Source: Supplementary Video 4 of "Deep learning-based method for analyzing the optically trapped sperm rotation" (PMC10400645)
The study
The authors hold single human sperm in a 532 nm optical tweezer, film them through a 100x oil objective, segment the head in each frame with a trained U-Net++ network, fit an ellipse to it, and use the change in ellipse angle between frames to measure head rotation.

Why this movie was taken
It appears to show the contour and ellipse-fitting step on one sperm. The frames are processed output, not raw microscopy or fluorescence: white is the segmented head mask, black is background, and the green outline is the contour or fitted ellipse. The green number is the fitted ellipse's phase (orientation angle, presumably in degrees). The yellow number pair is not explained; it may be the ellipse's axis lengths in pixels. Single panel. The detailed legend is not available, so which sperm, its condition and the laser power are unsure. The camera recorded at 163 frames per second; the movie's own time step and scale are not given.

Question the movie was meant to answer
How do the outline and orientation of the segmented head behave over time, and does the fit follow them?

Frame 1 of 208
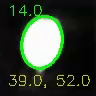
The system is one human sperm held by its head in an optical trap, where laser light pulls the dense, refractile head toward the focus while the tail remains free to push. The head is a flattened oval packed with condensed DNA and capped by the acrosome. Behind it, a neck joins the mitochondria-bearing midpiece and the flagellum, where dynein motors slide microtubules and bend the tail. In a trapped cell, swimming thrust cannot carry the head away easily, so beating can appear as head rocking, rolling or turning; trap forces and Brownian motion may add to this. The experiment reads that motion from the head's fitted orientation.

At this moment the head presents a smooth oval with its long axis tilted slightly, at a phase of 14.0. If the paired values are axes, 39 by 52 gives an elongation of about 1.3, consistent with a broad face turned mostly toward the objective, since an edge-on head should look much narrower. The ellipse hugs the head closely. A faint nub at one pole may be the neck, but the mask omits the tail, so neither beating nor rotation can be judged yet. An ellipse also cannot distinguish front from back.

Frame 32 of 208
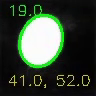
The trapped head is rocking while the trap holds it roughly in place. Its fitted axis swings from 14 through 27 to 34, then returns to 19, a net change of only 5. Flagellar beating probably torques the head against the trap's restoring pull, although trap torque and Brownian motion could contribute. Each outline is held for eight movie frames, so the pauses are repeated measurements, not a resting cell.

Early in the swing the outline briefly shrinks to 33 by 47 before recovering to 41 by 52. In the companion raw recording of this cell the head is then narrow, tapered at the front and sharply focused, so a roll off its broad face explains the lost width. The mask also takes in the bright halo around the head, so a change of focus alters its size and can explain much of the lost length.

The raw recording places the midpiece at the lower end at every measurement here, so the first nub was probably the neck and the front pole is the upper one. The bright patch near the front pole mid-swing coincides with a fixed speck in the background, not with a neck. The head has therefore not made a half-turn between these measurements, although an unseen full turn between two of them would still be missed.

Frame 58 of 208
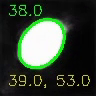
The trapped head makes a larger swing and only partly returns: its axis dips from 19 to 16, jumps to 40, reaches 46, then falls back to 38. The head stays near the trap centre, so this is mainly turning in place. Flagellar torque working against the trap is the likely driver: in the companion raw recording the midpiece swings round with the head and stays at its lower end, which also excludes a half-turn. The reversal favours rocking over steady spin in the image plane.

During the swing, the head's apparent length drops from 51 to 48 while its width stays at 38, then recovers to 53 by 39. The mask fades at the front pole at the same time, and in the raw recording the edge there is faint. The front may be pitching out of focus, but lost segmentation accounts for at least part of the shortening. By the end of the swing the front of the head tapers in the raw recording, so a roll has probably begun that the ellipse's width does not report.

The signal just outside the front pole is brightest when that pole reaches the fixed background speck, so it is not neck or midpiece.

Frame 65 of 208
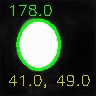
The trapped head swings back through upright: its axis goes from 38 to 178, most simply a 40-degree turn, since an ellipse at 178 is the same as one at -2. The apparent 140-degree jump comes from the angle wrapping at 180. The companion raw recording shows the midpiece still at the lower end, so the head did not turn 140 degrees the other way to end upside down. The change continues the return from 46, supporting rocking around the trap, probably as flagellar torque and the trap's restoring pull trade dominance. It falls between two distinct measurements, so its speed is unknown.

The head also looks rounder, going from 39 by 53 to 41 by 49. In the raw recording its front changes from tapered to broad, so it probably rolls its broad face back toward the objective. Pitch or a blurred front edge could add the shortening. The midpiece is faint and pale there, as if out of focus, which suggests the tail has swung out of the image plane.

The patch beside the front pole fades as the head leaves the fixed speck. The rounder outline makes the fitted angle less certain.

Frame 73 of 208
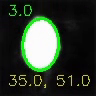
The trapped head rolls about its long axis, turning its flattened face partly away from the objective. Its width drops from 41 to 35 while its length barely rises, from 49 to 51, and its axis shifts only 5 degrees, from 178 to 3 across the wrap. The companion raw recording supports this strongly: the broad, blunt front becomes a narrow, pointed profile, as a flattened head does when turned toward its edge. If the head is about half as thick as it is wide, a roll of a few tens of degrees would suffice, although the halo included in the mask makes any angle approximate.

Other trapped human sperm lying horizontally roll at about 8 turns per second, driven by the tail's beat [PMC9790903], and the same torque probably acts here. Most of the width is lost from one flank, so the head also shifts slightly sideways. The change occupies one step between distinct measurements, leaving its speed and direction unknown and allowing more than one turn.

Faint signal beyond the lower pole matches the edges of the midpiece, which in the raw recording extends straight back, in focus and in line with the head.

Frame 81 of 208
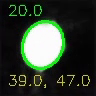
The trapped head rolls its broad face back toward the objective and may also pitch slightly out of plane. Its width recovers from 35 to 39, and in the companion raw recording its pointed front becomes broad again with a bright spot near one flank. Its fitted length falls from 51 to 47, but the raw head shortens far less, so most of that loss is probably mask rather than pitch. The axis also turns from 3 to 20, reversing the earlier swing toward upright, so rocking remains the simplest account, probably as a three-dimensional flagellar beat torques the head against the trap.

Most of the shortening is at the front pole, where the mask dims just inside the outline. One flank moves outward while the other barely moves, so some sideways shift is likely too.

A nub returns at the lower pole, where the raw recording shows the midpiece swinging round with the head and staying in line with it. The head has therefore not made a half-turn, but the turn falls in a single step and its speed is unknown.

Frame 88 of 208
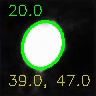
The trapped head shows no visible change: its axis stays at 20 and its outline at 39 by 47, and the faint nub at the lower pole and the dimming inside the upper pole persist unaltered. This is probably one measurement held on screen for at least eight movie frames, not a sperm that has stopped moving. Even an immotile cell in a trap should jitter through Brownian motion, and a beating flagellum would add more, although sub-pixel motion could be lost in the segmentation.

The hold therefore says nothing about whether the flagellum is pausing or the trap is balancing its torque. The nub's persistence is also not independent support for a neck at that pole, and the shortened outline still awaits a new measurement to separate out-of-plane pitch from lost segmentation.

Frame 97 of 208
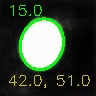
The trapped head rocks out and back again, and probably rolls its broad face more fully toward the objective as it returns. Its axis goes from 20 to 32, then to 15, still inside the range of earlier swings, so restrained rocking under flagellar torque and trap pull remains the simplest account. The companion raw recording shows the midpiece at the lower end throughout, so no half-turn occurred between these measurements.

On the outward swing the head's outline regains length, from 47 to 52, with width nearly steady at 38, and the dimming inside the front pole clears. The raw head is tapered at the front there, so it is rolled partly off its broad face. On the return, width rises to 42 while length stays at 51, and the raw front becomes broad. That fits a roll more than a pitch, although a thicker halo also broadens the outline.

The lower nub disappears although the midpiece is still attached there, so its absence reflects the network, not the anatomy. The signal beyond the front pole stays fixed while the head turns because it comes from a background speck.

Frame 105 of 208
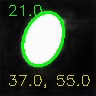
The trapped head advances along its own long axis, front first, and rolls partly off its broad face. The front pole moves further than the lower pole follows, shifting the head's centre by roughly a tenth of its length. Flagellar thrust displacing the head until the trap's pull balances it could do this, and the direction fits because the companion raw recording shows the tail at the trailing end; drift or Brownian motion could contribute. The midpiece is faint and pale in that recording, so the tail has probably swung out of the image plane.

Width falls from 42 to 37 and the raw front narrows, which fits a roll. Fitted length rises from 51 to 55, the longest noted so far, but the raw head is surrounded by a strong halo at the front and the mask includes it, so 55 cannot be taken as true length or used to infer earlier pitch.

The axis turns only from 15 to 21, within the rocking range, in one step of unknown speed. The signal near the front pole stays put as the head moves because it is a background speck.

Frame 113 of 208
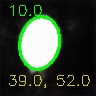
The trapped head slips back along its long axis, tail end first, while swinging toward upright, undoing most of its previous advance. Its centre retreats by roughly a tenth of its length, with a smaller sideways shift, and its axis turns from 21 to 10. This return supports trap pull against fluctuating flagellar thrust over steady drift, though Brownian motion could also move it both ways. The whole change falls in one step after a held outline, so its speed is unknown.

Length falls from 55 to 52 and width rises from 37 to 39. A slight roll toward the broad face could add the width, but both changes are close to segmentation error, and a weaker halo could shorten the outline without pitch.

A nub reappears at the lower pole with faint signal beyond it. In the companion raw recording the midpiece there comes back into focus and extends almost in line with the head, so the nub marks the neck end and the earlier advance was head-first. The signal near the front pole stays behind as the head retreats because it is a background speck.

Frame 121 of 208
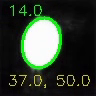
The trapped head makes only a small adjustment, tipping from 10 to 14 and shifting slightly sideways, well inside its earlier swings. This suggests the trap is holding it near a preferred orientation, with weak flagellar torque or Brownian motion enough to explain the turn. The step follows a held outline, so its speed is unknown.

The head's outline shrinks almost evenly, from 39 by 52 to 37 by 50, leaving elongation near 1.3. Both poles draw in by similar amounts, while the width is lost from one flank. The companion raw recording shows a crisper outline and a fainter front edge, so a change of focus, which thins the halo that the mask includes, is a likely cause. The interior also changes: a bright spot appears near one flank at the front, so some roll probably occurs as well.

The nub at the lower pole fades, but signal persists beyond that pole. It matches the midpiece in the raw recording, which extends from this end and bends slightly relative to the head.

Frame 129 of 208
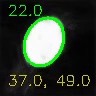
The trapped head makes one of its cleaner in-plane turns, rocking from 14 to 22 while its size barely changes, from 37 by 50 to 37 by 49. Little roll or pitch is needed, so a flagellar torque about the beam axis is probably enough, with Brownian motion still possible. In the companion raw recording the midpiece swings the same way and somewhat further, from leaning slightly less than the head to leaning slightly more, which supports the tail as the driver. The head's centre also shifts slightly sideways, as an off-axis push against the trap would cause. The move follows a held outline, so its speed is unknown.

Beyond the lower pole, faint signal now forms two streaks trailing obliquely, roughly along the head's new axis. They match the two bright edges that flank the dark midpiece in the raw recording, so they are one midpiece seen by its borders, not two tails.

The new dim spots inside the mask are more likely low network confidence than nuclear vacuoles.

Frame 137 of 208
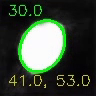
The trapped head slides toward its neck end and tips further from upright, with its axis going from 22 to 30, still within its rocking range. The head's centre moves by roughly a tenth of its length, as the lower pole advances more than the front pole withdraws. The companion raw recording confirms the tail at that end, so this is a tail-first slip, probably the trap pulling back as flagellar thrust weakens, although Brownian motion or drift could do it. The change follows a held outline, so its speed is unknown.

The head's outline also grows on both axes, from 37 by 49 to 41 by 53. In the raw recording the edge is blurrier and carries extra rings, so a move along the beam that changes focus probably accounts for much of the growth. Some roll is possible too, because the bright spot inside the head changes place.

A slight nub returns at the lower pole. The oblique streaks fade in the mask, but the midpiece is still there in the raw recording, close to the head's axis, so their loss is a matter of network output. The dim interior spots vanish too, supporting uncertainty over vacuoles.

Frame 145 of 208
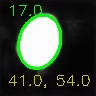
The trapped head rocks back toward upright, its axis turning from 30 to 17, while its centre moves by nearly a tenth of its length, partly toward the front pole and partly sideways. This partly undoes the last slip and again fits flagellar thrust and torque fluctuating against the trap's restoring pull, though Brownian motion could contribute. The turn follows a held outline, so its speed is unknown.

The head's fitted outline barely changes, from 41 by 53 to 41 by 54, yet the companion raw recording shows the front going from broad to tapered. The head has therefore probably rolled as well, and the ellipse's width does not report it. The recurring large outline suggests a continuing change of focus more than a flat, broadside pose.

Faint signal beyond the lower pole moves in the direction of the turn but overshoots the head's axis. The raw midpiece does the same: it bends slightly relative to the head and grows pale further back, as if leaving the image plane. The bent-neck reading is therefore supported, as is a tail at this end.

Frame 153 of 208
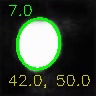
The trapped head rocks further toward upright, from 17 to 7, and rolls its broad face toward the objective; its front pole may also leave the focal plane. Its length drops from 54 to 50 while its width holds, at 41 then 42, and nearly all the loss is at the front pole, with the lower pole almost still. In the companion raw recording the front edge is faint and the head a little shorter, so pitch could contribute, but the mask has also lost part of that faint edge and no tilt angle can be assigned.

The front of the raw head changes from tapered to broad and blunt, and the bright spot returns inside it, which supports the roll although the ellipse's width hardly changes.

The mask dims inside the front pole, as in the earlier shortened outlines, so this dimming marks a front edge the network detects poorly. The rounder outline makes the angle less certain.

The oblique signal at the lower pole gives way to a diffuse haze, but the raw midpiece is in focus again. It leans slightly away from the head's axis, so a flexing neck remains the likely account.

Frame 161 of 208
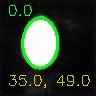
The trapped head rolls about its long axis, turning its broad face partly away from the objective. Its width falls from 42 to 35 while its length barely changes, from 50 to 49. The companion raw recording supports this strongly: the blunt front becomes a sharp, pointed profile. Both flanks draw in, one more than the other, and the centre moves only slightly, so a sideways slip or one-sided clipping explains less than in the earlier roll. The head is also at its sharpest focus, and the thinner halo accounts for some of the narrowing, so the roll angle cannot be fixed from the outline.

The axis also turns from 7 to 0, and the narrower outline makes that angle firmer. A similar round-to-narrow change occurred near upright before, hinting that rolling and rocking are coupled, as a three-dimensional flagellar beat could produce, though two cases cannot establish a cycle.

The dimming inside the front pole clears without the length recovering, which weakens my use of it as a sign of pitch. The step follows a held outline, so roll speed and direction remain unknown. The haze beyond the lower pole overlies the midpiece, which extends straight back in the raw recording.

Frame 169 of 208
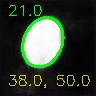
The trapped head rocks away from upright, its axis turning from 0 to 21, and probably rolls part of its broad face back toward the objective. Its width rises from 35 to 38 while its length barely changes, from 49 to 50, so little pitch is needed. In the companion raw recording the sharp point at the front becomes blunter, which supports the roll. The centre shifts slightly sideways and one flank makes most of the advance, so the trap is also yielding to a push.

This round, then narrow near upright, then tilted and broader sequence closely resembles an earlier one, strengthening the idea that a three-dimensional flagellar beat couples roll to rocking. However, the head has also been narrow at a similar tilt, so the link is not strict. The single step after a held outline gives no beat period.

Weak signal beyond the lower pole shifts with the turn. It follows the midpiece, which in the raw recording turns with the head and stays in line with it, so neither a half-turn nor a sharp bend at the neck has occurred. Faint dimming inside that pole, without shortening, further weakens dimming as a pitch cue.

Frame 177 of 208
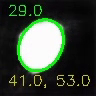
The trapped head rocks further from upright, its axis going from 21 to 29, while sliding tail-first by under a tenth of its length, almost exactly along its axis. The companion raw recording shows the midpiece at the leading end and in line with the head. The trap is probably pulling back against weakening flagellar thrust, though Brownian motion could contribute. The outline enlarges, from 38 by 50 to 41 by 53, as the head rolls toward its broad face and probably changes focus, since the raw edge carries extra rings.

This closely repeats a slip five measurements earlier, with nearly the same start and end postures, and the raw head here is almost the same image as then, down to the bright spot and dark curl inside it. It also extends the resemblance to the earlier upright-to-tilted sequence. Such recurrence favours flagellar drive over purely random jitter, but sparse measurements could disguise the true beat.

The lower nub returns, but the mask also bulges past the ellipse on one flank near the front, so such bumps are not specific to the neck.

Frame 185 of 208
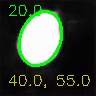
The trapped head advances front-first and rocks back toward upright, reversing the last slip, its axis turning from 29 to 20. Its centre moves by a little over a tenth of its length, mainly along its axis with some sideways shift. Renewed flagellar thrust probably pushes the head forward against the trap, and the companion raw recording, with the tail at the trailing end, fits that direction; Brownian motion could contribute.

The slip and return repeat a pair of moves five measurements earlier, and the raw images match closely. As in that return and the earlier long advance, the midpiece grows pale behind the head, so the tail has probably swung out of the image plane again. This strengthens a three-dimensional flagellar drive over random jitter, although such sparse sampling could still alias the true beat.

The head's outline goes from 41 by 53 to 40 by 55, matching its earlier longest length, also reached on an advance. The raw front tapers inside a broad halo, so a roll and a focus change both occur, and 55 probably includes halo rather than giving the flat length.

The lower nub vanishes with the midpiece's contrast. The small bump at the front flank lies on the head's blurred edge and is not a neck.

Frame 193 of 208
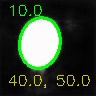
The trapped head slips back tail-first and rocks toward upright, its axis turning from 20 to 10. It also rolls toward its broad face and may pitch slightly. Fitted length falls from 55 to 50 with width held at 40, but in the companion raw recording the head shortens much less while its tapered front becomes broad. A thinner halo and the roll therefore explain much of the change, and no tilt angle can be assigned. The front pole withdraws further than the lower pole advances, so the head also shifts back by nearly a tenth of its length, probably as trap pull overtakes flagellar thrust.

Nearly the same turn, with shortening, occurred five and ten measurements earlier, and the raw images match at both, so a recurring flagellar drive looks likelier than jitter alone. That spacing is not a beat period, because the sampling step is unknown and the true beat could be aliased.

A lower nub returns as the midpiece comes back into focus in the raw recording. It sits slightly off the head's axis, as the midpiece itself does, so it marks the neck end and a half-turn has not occurred.

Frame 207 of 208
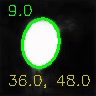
The trapped head rolls about its long axis again, turning its broad face partly away from the objective. Its width falls from 40 to 36 while its length slips only from 50 to 48 and its axis barely moves, from 10 to 9. The companion raw head narrows too and becomes crisper, so roll and a thinner halo both contribute. Most of the loss is on one flank, and a small sideways shift adds to it.

Narrowing also followed the near-upright posture five and ten measurements earlier, supporting flagellar drive. Fifteen measurements earlier the head was broadening instead, so the rhythm is not strict. The single step gives no roll speed.

Signal below the lower pole lies close to the head's axis and matches the midpiece, which in the raw recording has stayed at this end throughout. The head ends near its starting angle of 14, and the fit has followed its mask closely. Restrained rocking in the image plane is therefore well supported. Rolling is different: a head lying in the plane can turn fully about its long axis without changing the ellipse's angle, and other horizontally trapped human sperm do roll continuously [PMC9790903], so complete rolls between measurements are not excluded.

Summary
A laser trap holds a human sperm by its dense head, while a dynein-driven flagellum can still push and twist it. The mask omits the tail, but the companion raw recording of the same cell shows it leaving the lower pole at all 26 measurements. The movie gives no usable clock, and each measurement is held for eight movie frames, so times are frame numbers. The head rocked in the image plane: from 14 (frame 1) it swung to 34 and back to 19 by frame 32, then to 46 and back to 38 by frame 58. It crossed upright to 178, equivalent to −2 (frame 65), and later moved between 0 and 32, ending at 9 (frame 207). Where the midpiece can be measured in the raw recording, its angle follows the head's (correlation 0.9). Narrowing with a front that turns from blunt to pointed (frames 73, 161) shows roll about the long axis. Shortening (frames 153, 193) is weaker evidence for pitch, because the mask includes the bright halo and loses faint front edges. Head-first advances and tail-first slips (105–113, 177–193) fit flagellar thrust working against trap pull. Brownian motion, trap torque and focus changes could contribute.

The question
Largely answered for in-plane angle. The ellipse follows the mask's orientation within about 5 degrees, from round (frame 65) to narrow (161), with small misses such as the bulge at 177. The mask in turn surrounds the raw head and its halo, so angle is more trustworthy than length. Orientation stays within about 48 degrees, from −2 to 46, with repeated reversals. The jump from 38 to 178 (frames 58–65) is angle wrapping and must be unwrapped before calculating rotation; the tail's constant side excludes an upside-down head at any measurement. The ellipse angle does not report rolling about the long axis, which changes mainly width and front shape. Rotation speed stays unknown. In the wide-field companion recording, free sperm move more than half a head length between successive measurements, too far for neighbouring frames at 163 per second, so the measurements are probably tens of milliseconds apart. At that spacing, rolling at the 8 turns per second reported for horizontally trapped human sperm [PMC9790903] would be sparsely sampled.

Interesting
1. *Recurring posture.* Similar tilt, advance and slip sequences returned about every five measurements (roughly 40 movie frames; 105–113, 145–153, 185–193). The raw head images recur at the same spacing, more than shuffled order would give, and the midpiece repeatedly fades out of focus on the advances. This favours a three-dimensional flagellar drive, but the spacing could be an alias of a faster beat. Confidence: moderate for recurrence, low for its period. Test: timestamped imaging of head and tail at the full camera rate, comparing live with immotile trapped sperm.

2. *Roll coupled to rocking.* The head narrowed after near-upright postures (65–73, 153–161, 193–207), and the raw front became narrower each time. Whether it rolls back and forth or turns fully cannot be told. Confidence: high for roll, low for coupling. Test: follow the bright spot inside the head at full frame rate, or use multi-plane imaging.

3. *Neck at the lower pole.* Weak mask signal there (frames 1, 81, 121, 207) matches the midpiece and its two bright edges in the raw recording; the nearly fixed signal beside the front pole is a background speck. Advances are therefore head-first. Confidence: high. Test: add a tail class to the segmentation, which would also remove the ellipse's front–back ambiguity.

